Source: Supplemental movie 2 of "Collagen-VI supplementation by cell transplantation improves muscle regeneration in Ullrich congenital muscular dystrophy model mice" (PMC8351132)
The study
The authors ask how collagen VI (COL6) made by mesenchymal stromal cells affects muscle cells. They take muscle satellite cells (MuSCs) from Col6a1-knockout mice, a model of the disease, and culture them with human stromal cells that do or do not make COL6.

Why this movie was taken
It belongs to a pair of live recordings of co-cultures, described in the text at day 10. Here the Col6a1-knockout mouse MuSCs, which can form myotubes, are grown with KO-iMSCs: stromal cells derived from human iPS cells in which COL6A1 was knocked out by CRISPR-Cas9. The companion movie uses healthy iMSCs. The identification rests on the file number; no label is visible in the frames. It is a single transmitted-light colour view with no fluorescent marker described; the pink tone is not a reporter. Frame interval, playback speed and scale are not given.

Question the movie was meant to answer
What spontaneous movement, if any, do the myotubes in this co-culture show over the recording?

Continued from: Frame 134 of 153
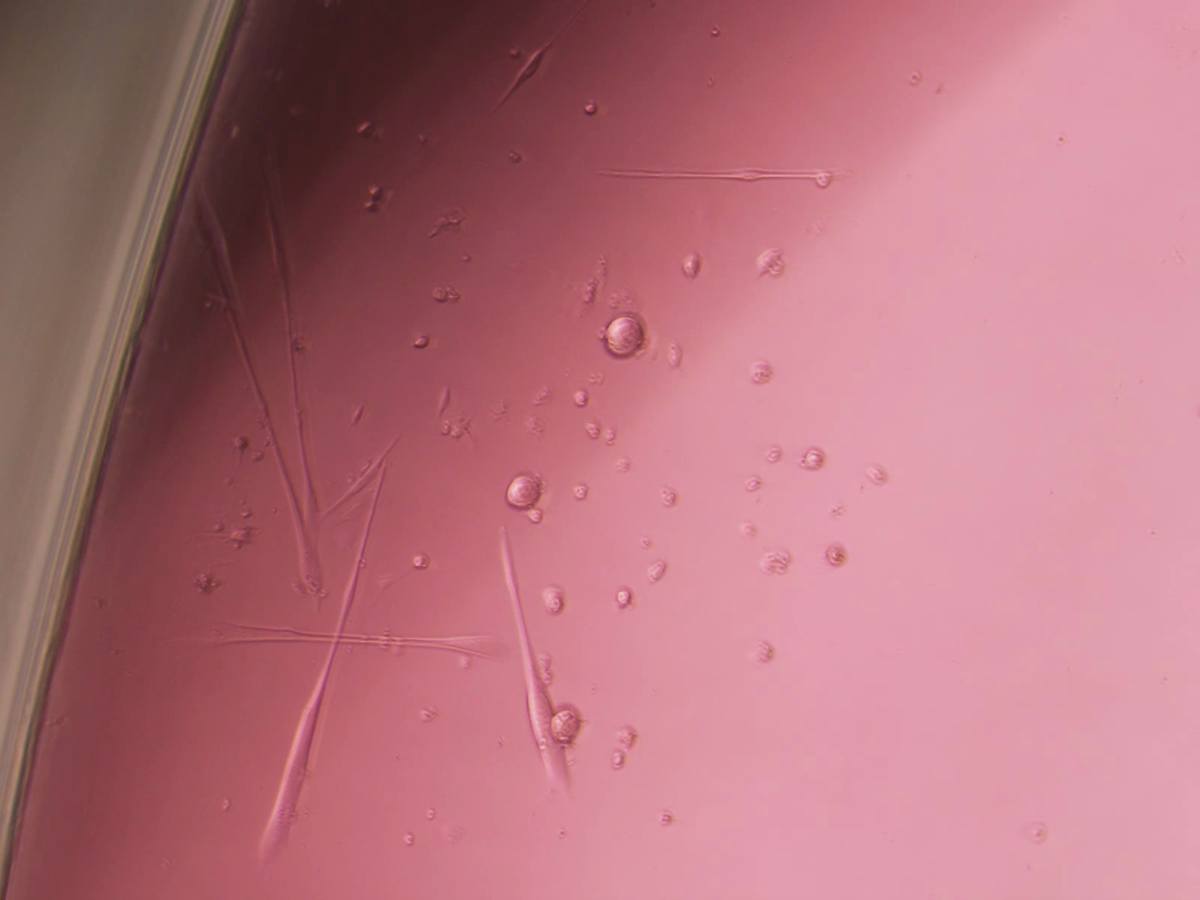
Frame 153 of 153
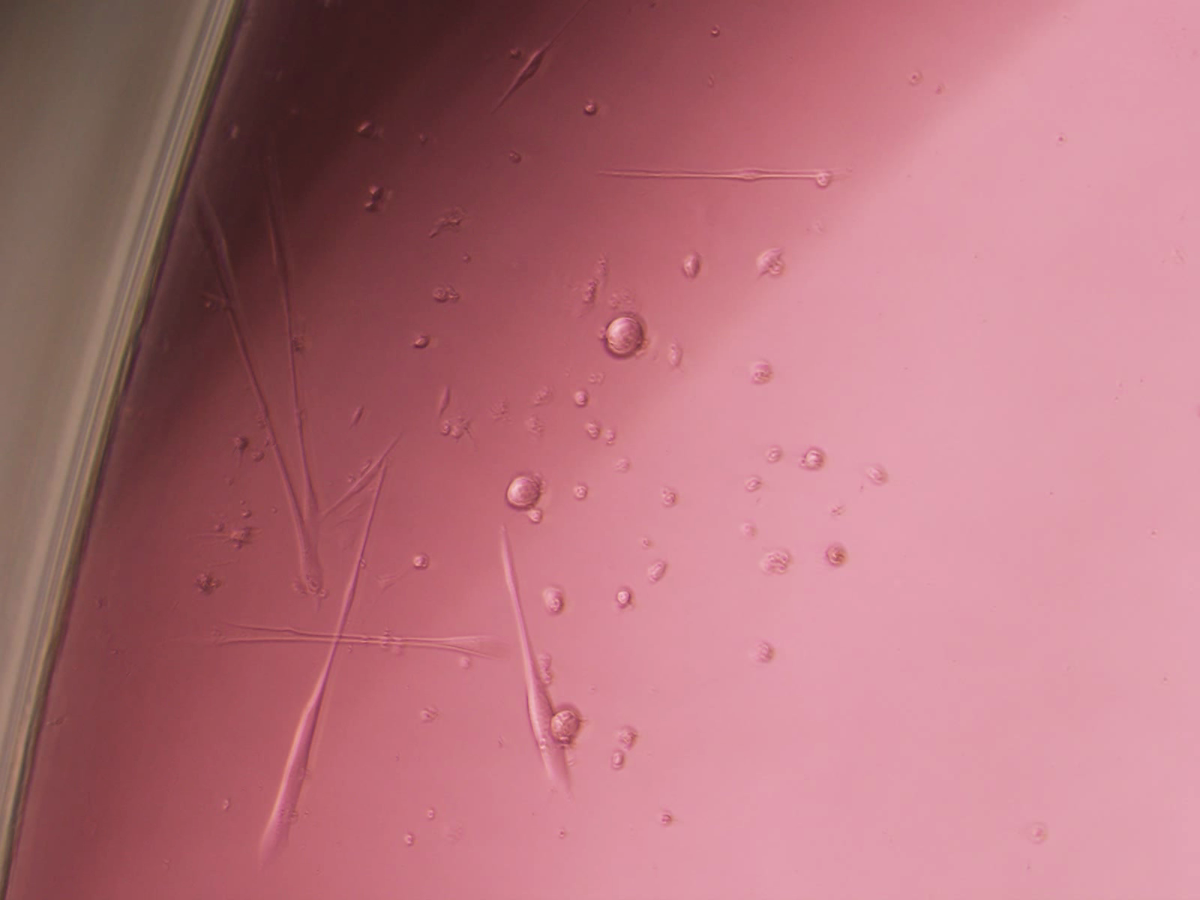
The myotube-like cells end the recording as they began it, with no spontaneous contraction visible in any of them. The two swollen cells, the converging pair near the well wall and the thin crossing cells keep their lengths, bends and ends to the last frame, and their bodies do not slide between those ends. For the movie's question, the answer in this field is no resolvable movement in any frame. In the companion with healthy stromal cells, a striated myotube twitches about 16 times in a recording of similar frame count, with displacements roughly ten times the smallest this movie could hide. Only much smaller shortenings, or firing rarer than the recording is long, remain possible.

The field also holds few cells that look like spread stromal cells, unless some of the slender spindles are stromal, whereas the companion field is carpeted with flat cells. If the partners are truly scarce here, the muscle cells could lack secreted growth factors and other matrix as well as collagen VI, so the sparse, quiet muscle need not reflect collagen VI alone. Matching stromal numbers between the two co-cultures, and adding purified collagen VI to this one, would test whether the missing matrix itself limits myotube formation or contraction.

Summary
Satellite cell progeny build muscle by leaving the cell cycle, fusing into myotubes and assembling sarcomeres. Interstitial stromal cells normally secrete most of the surrounding collagen VI, which supports muscle survival and regeneration. Here, both mouse satellite cells and human stromal partners should lack normal collagen VI. Once excitation, calcium release and sarcomeres are coupled, cultured myotubes can twitch without nerves.

At frame 1, muscle formation already looks sparse: a handful of long, slender myotube-like cells lie near the well wall, crossing or converging among scattered rounded bodies. Through frames 39, 77 and 115 to frame 153, these cells keep their lengths, bends and ends, and their bodies do not slide between those ends. None visibly shortens, fuses, migrates or detaches, and the rounded cell against one swollen myotube-like cell is not tugged. The cells therefore remain anchored but mechanically quiet. They could lack mature sarcomeres, spontaneous excitation or effective calcium release; stillness cannot separate these, nor exclude a steady contracture from before the recording. Frame numbers are the only clock, so the real duration is unknown.

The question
The myotube-like cells show no resolvable spontaneous movement in any of the 153 frames: the converging pair, the two swollen cells and the crossing thin cells hold position to about a thousandth of a cell length. The companion with healthy stromal cells shows what a working myotube does: a long, visibly striated myotube twitches about 16 times in 166 frames, irregularly, never pausing for more than about 20 frames, and parts of it move roughly ten times further than the limit here while the surrounding cells stay still. The movie thus answers the question for this field and duration: twitching like the companion's is absent. Much smaller shortenings, or rarer firing, remain possible, scale and playback speed may differ between the movies, and the cells' identity as myotubes rests on shape. One field of each co-culture cannot show that missing collagen VI causes the quiet, especially as the companion also holds far more flat, probably stromal cells. That needs replicate fields, matched stromal numbers and restored collagen VI.

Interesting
1. Two myotube-like cells are swollen toward one end and drawn out thinly toward the other, in every frame. Nuclei and cytoplasm may be clustered there, as in immature or poorly organised myotubes. No striations are resolved in them, unlike in the companion's twitching myotube, which fits immaturity, although optics and thickness could hide them. The shape is clear; the meaning is a guess. Nuclear and myosin heavy chain staining would test it.

2. Several long cells cross or converge without aligning. Poor guidance by matrix or neighbours might explain this, but low density alone could too. My confidence in a matrix effect is low. Growing equal cell numbers on grooved or collagen VI-coated surfaces would separate these explanations.

3. Compact bodies, more than fifty including some debris, far outnumber the handful of elongated cells, and few cells look like spread stromal cells, whereas the companion field is almost continuously covered by flat cells. This could reflect poor survival or adhesion of either partner, uneven seeding, or simply a field chosen at the edge of the well. I am confident of the imbalance in this field but unsure of its cause. Human-specific nuclear staining, a myogenic marker and a viability dye, followed from seeding, would show which cells were lost and when.

